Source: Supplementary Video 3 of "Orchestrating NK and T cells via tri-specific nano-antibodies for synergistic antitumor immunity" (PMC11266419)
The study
The authors attach three antibodies (against PDL1, 4-1BB and NKG2A) to an albumin/polyester nanoparticle, giving a "Tri-NAb" designed to bind natural killer (NK) cells, CD8+ T cells and tumour cells, and test what it does to these cells in culture and in mice.

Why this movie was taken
NK and T cells themselves carry targets of the Tri-NAb, including PDL1, so the particle could link immune cells to each other. Here mouse NK cells (DiD dye, blue) and CD8+ T cells (CFSE dye, green) are incubated together with Tri-NAb (10 µg/mL of each antibody); no tumour cells are mentioned for this test. Propidium iodide (red), added before imaging, marks dead cells. Filmed on an ImageXpress Micro Confocal high-content system within 6 h of treatment. Single panel, 14 frames, of which about 9 are distinct; frame interval and scale are not given. Companion videos show each cell type alone.

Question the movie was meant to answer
When NK and CD8+ T cells are together with Tri-NAb, how do they behave towards each other, and do cells die?

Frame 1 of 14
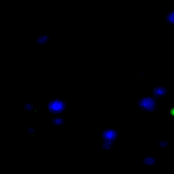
Two kinds of mouse killer lymphocyte share this culture: NK cells, whose membranes carry DiD, and CD8+ T cells, whose proteins carry CFSE. Both kill by forming a tight synapse with a target and releasing perforin and granzymes. Healthy lymphocytes are normally spared, partly because self MHC class I, including Qa-1b read by NKG2A, restrains NK cells. Tri-NAb could block that brake, engage the costimulator 4-1BB and, through PDL1 or its other targets, tether one immune cell to another. The experiment asks whether such bridging makes the cells cluster, and whether contact turns into killing.

At this point the lymphocytes are mostly dispersed and intact to propidium iodide, which enters only cells with ruptured membranes and shows no clear signal here. NK cells dominate the field as rounded single cells and a few close pairs, which may be tethered or may simply have settled together. One has dim, lumpy DiD-labelled material at its side, perhaps a neighbouring cell or fragments. Their uneven brightness probably reflects dye loading and focal depth. Only one bright T cell is visible, cut off by the field edge and not touching an NK cell; faint CFSE specks beside dim NK cells are too small to call T cells. No NK–T conjugate is evident yet.

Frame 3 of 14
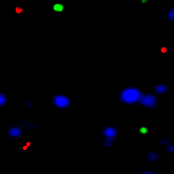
The lymphocytes are still meeting and parting, and the clearest new contact is between NK cells: a large, strongly DiD-labelled cell now abuts an NK cell that was already there, making a loose chain of three. Tri-NAb could tether them through shared PDL1 or NKG2A, but cells settling side by side would look the same. In contrast, the dim NK cell beside the bright NK cell on the other side of the field is gone, so that closeness was not a firm bond. More CFSE-labelled T cells have entered, yet none contacts an NK cell.

Propidium iodide now marks several small, compact dead bodies, two of them joined. They lie where no labelled cell was seen before, so they probably drifted or settled in already dead. Two of the three sites are away from clear NK or T cells; the joined pair lies less than one NK diameter from a newly arrived NK cell but does not touch it, and that cell excludes the dye. The origin of the corpses is uncertain, since they are smaller than an intact lymphocyte and carry neither DiD nor CFSE, as fragments or leaked-out cells might. No contact-dependent killing has been seen.

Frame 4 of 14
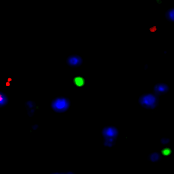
The newest NK–NK contact did not hold: the large, strongly DiD-labelled cell has left the chain, while its two former neighbours remain almost in place. That weakens the case for a firm Tri-NAb tether there. Those two, and the NK cell with lumpy material at its side, may be bound together or simply resting on the dish. T cells have changed position, by crawling or drifting, and now lie nearer NK cells: one beside a newly arrived NK cell, another almost against a dim one. Gaps still separate them, so no NK–T synapse is evident.

The two joined dead bodies seem to have moved as a unit, fitting passive drift of stuck corpses. The one new hint of death is propidium iodide over an NK cell at the field edge, previously unmarked. Its membrane may have ruptured, but the small patch could equally be a dead fragment lying on it; no T cell is visible beside it.

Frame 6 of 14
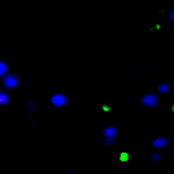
A T cell has now come very close to an NK cell and then gone. Between the last view and this one, a round, bright T cell lay almost against the NK cell with lumpy material, separated by a thin gap. A similar bright T cell, probably the same one, now sits clear of it on the other side, while the NK cell is almost unmoved and both exclude propidium iodide. Any Tri-NAb bridge between them was too weak or too brief to hold them.

NK cells are meanwhile gathering with each other. Two strongly DiD-labelled NK cells have arrived beside the one at the field edge; the newcomers nearly touch, while a narrow gap separates them from the third. Chance settling remains possible, since earlier contacts came apart. Another newly arrived NK cell looks elongated with a tapered end, but it lies over the spot where a dim, stationary DiD-labelled body sat before, so overlap explains the shape as well as crawling does. A small, irregular T cell could be migrating or shrinking, and is propidium iodide-negative.

The free dead bodies are gone, probably carried away. At the edge NK cell, the propidium iodide patch first covered part of the cell and has now shrunk to a sliver at the border while the cell stayed in place, favouring a separate dead fragment over NK death. Faint CFSE material near one former corpse site had already begun to appear elsewhere along that side, so it is probably drifting T-cell debris and does not show killing.

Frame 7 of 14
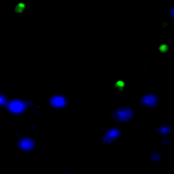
The NK cells keep exchanging neighbours rather than building a stable cluster. The trio at the field edge has broken up: one strongly DiD-labelled NK cell, probably one of the two recent arrivals, now lies against the edge cell, and another NK cell sits alone farther off. The long-lived pair across the field has also lost its smaller partner, so if Tri-NAb was bridging those two, the bond was reversible. One attachment holds for now: the lumpy DiD-labelled material has swung round with its NK cell and stayed joined, as membrane blebs, a trailing process or stuck fragments would. A large NK cell has arrived close to it.

Three T cells are in view, all propidium iodide-negative and apart from NK cells. Two have a bright body with a dimmer lobe, suggesting motile polarity or overlapping cells. Propidium iodide at the edge NK cell remains only a sliver at the border of view, too little to tell a dying cell from a dead fragment lying against it; its strong DiD is no help, because a membrane dye can stay on a dead cell. No killing is evident.

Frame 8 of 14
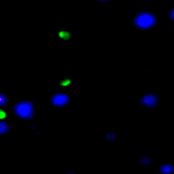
T cells have again come close to NK cells, but none has clearly joined one. At the field edge, a compact, bright T cell lies between the resident NK cell and another NK cell, with narrow gaps on both sides. Tri-NAb could be starting to bridge these cells, though chance crowding is equally possible. A second T cell, elongated and probably crawling, lies near a bright NK cell but still apart. All T cells in view remain propidium iodide-negative.

The NK contact at the edge has opened again, another sign of weak or absent tethering. The NK cell carrying lumpy material has gone, and a dim, two-lobed DiD-labelled body now sits at its site. It may be that material left behind, which would mean it was only loosely attached, or a different cell. Propidium iodide at the edge NK cell is still a sliver at the border and does not settle whether the cell is dying; a dead fragment against it fits as well. No killing is evident.

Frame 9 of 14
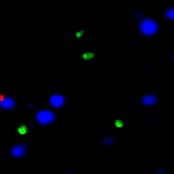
The one NK–T grouping that looked like the start of a bridge has come apart. The T cell and the two edge NK cells probably all shifted into the field, but wider gaps now separate them. A nearby large NK cell moved in roughly the same direction, so drift may explain much of this movement, and any Tri-NAb link was too weak to hold the group together. That large NK cell now almost touches another NK cell, whose pointed side faces it; this could be early adhesion or another passing encounter.

The edge NK cell now looks alive: propidium iodide fills an irregular, ring-like body overlapping only its margin, while the rest of the cell is unmarked. This strengthens the case for a separate corpse or fragment, although its origin is off view and past killing cannot be excluded. Four T cells, including a small, irregular one, remain propidium iodide-negative and apart from clear NK cells, so no NK–T killing is evident.

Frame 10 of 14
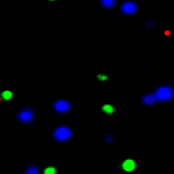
The near-contact between the large NK cell and its pointed neighbour has not matured into adhesion: the likely same two cells now sit clearly apart, both rounded. NK cells are still finding each other, though. A strongly DiD-labelled NK cell has come up against a dimmer one that barely moved and now overlaps it, the closest NK–NK contact in view. Tri-NAb could bridge them through shared targets, but only persistence would separate that from a chance encounter.

Six T cells are at least partly in view, all propidium iodide-negative. One lies beside an NK cell at the field edge with a narrow gap, so no synapse is evident.

The dead body at the other edge is now mostly out of view and next to a T cell, with no NK cell touching it. This further supports its being separate from the earlier NK cell. A new compact corpse has appeared where no labelled cell lay before, away from any clear NK or T cell, so it probably drifted in dead rather than being killed here.

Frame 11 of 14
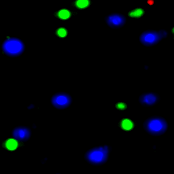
A T cell and an NK cell have now come into the closest mixed contact so far: a round, bright T cell abuts a dim NK cell near the field edge, their margins meeting with no clear gap. Tri-NAb could be bridging them through PDL1, NKG2A or 4-1BB, but neither cell flattens or spreads against the other as in a mature synapse, so a chance touch is equally possible. Both exclude propidium iodide.

The NK–NK overlap did not persist. The dim cell is almost in place but alone, and its strongly labelled partner has left, perhaps becoming the bright NK cell now sitting apart nearby. That again points to weak or absent tethering.

T cells are more numerous, about eight at least partly in view, including three loosely grouped but separate. Two NK cells have one-sided lumpy extensions, probably trailing processes or attached fragments. The only propidium iodide-positive body is small and detached, near a T cell but not touching it, so no killing is evident.

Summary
NK cells and CD8+ T cells kill through close contacts. Tri-NAb could create such contacts by bridging PDL1, NKG2A or 4-1BB on neighbouring lymphocytes, while NKG2A blockade could loosen an NK cell restraint. Actual times are unknown, so I use frame numbers.

NK cells predominated in frame 1. They repeatedly met and separated: a loose chain in frame 3 lost a member by frame 4, an edge trio in frame 6 had broken up by frame 7, and an overlapping pair in frame 10 was apart by frame 11. T cells became more numerous, from one partly visible to about nine. One came almost against an NK cell in frame 5 and was clear of it by frame 6; another lay between two NK cells in frame 8 and was apart in frame 9. The closest mixed contact, in frame 11, was still together in frame 12 after both cells had moved about two NK diameters in the same direction, and was out of view by frame 13. In frames 12–14, after the last step-by-step note, T cells gathered into a loose chain that ended as about seven cells in touching or closely spaced groups, and two NK cells stayed joined from frame 13 to 14 as they moved. Propidium iodide marked a few compact bodies in frames 3–11 and nothing in frames 12–14. Its overlap with an edge NK cell best fits a separate corpse by frame 9.

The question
The movie answers partly. With Tri-NAb, NK and CD8+ T cells stay mostly dispersed through frame 11, with brief contacts; late contacts last longer and are mainly T–T or NK–NK. Only one NK–T pair persists across two frames. No contact, including the crowded T cells at the end, is followed by propidium iodide entry: intact T cells exclude it throughout and no clear NK death is established. This argues against widespread mutual killing in this field. The membranes of T and NK killers are known to resist their own perforin (PMC6881447, PMC8330931), but nothing here tests whether that matters. Some death also occurs without the other cell type: in the companion movies of NK or T cells alone with Tri-NAb, propidium iodide-positive cells are present from the first frame. The movie cannot exclude weak bridging, killing off view or later death. It cannot show whether Tri-NAb caused any contact, because there is no untreated mixed culture, few cells are visible and cells drift through the field.

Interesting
1. T cells gather with each other, not with NK cells, in frames 12–14. The crowding is certain; adhesion is not. The lower part of the chain tightens from frame 13 to 14, but most cells are then moving in a common direction, so flow could sweep them together. Activated T cells elsewhere aggregate through LFA-1 and ICAM-1 (PMC6143661), and Tri-NAb could add PDL1 or 4-1BB links. Blocking LFA-1, with and without Tri-NAb and in still medium, would separate these.

2. Labelled fragments can pass for cell structures. The lumpy DiD-labelled material on one NK cell rotated with it (frames 1–7), but a dim, lobed body stayed at the site in frames 8–10 after the cell left, so it was probably loosely attached. A CFSE speck at an NK margin in frame 11 suggested trogocytosis, but a similar speck lies free in frame 12 and more float by in frames 13–14, which favours debris. High-resolution actin and annexin V imaging, and flow cytometry of single NK cells, would test both.

3. Two NK cells stay almost in place while neighbours come and go, one through frame 11 and the other through frame 12, suggesting that adhesive and mobile or drifting NK cells coexist. The NK-only companion also has two that barely move, so T cells are not needed. Tracking alongside inert beads on integrin-ligand and non-adhesive surfaces could separate adhesion from drift.

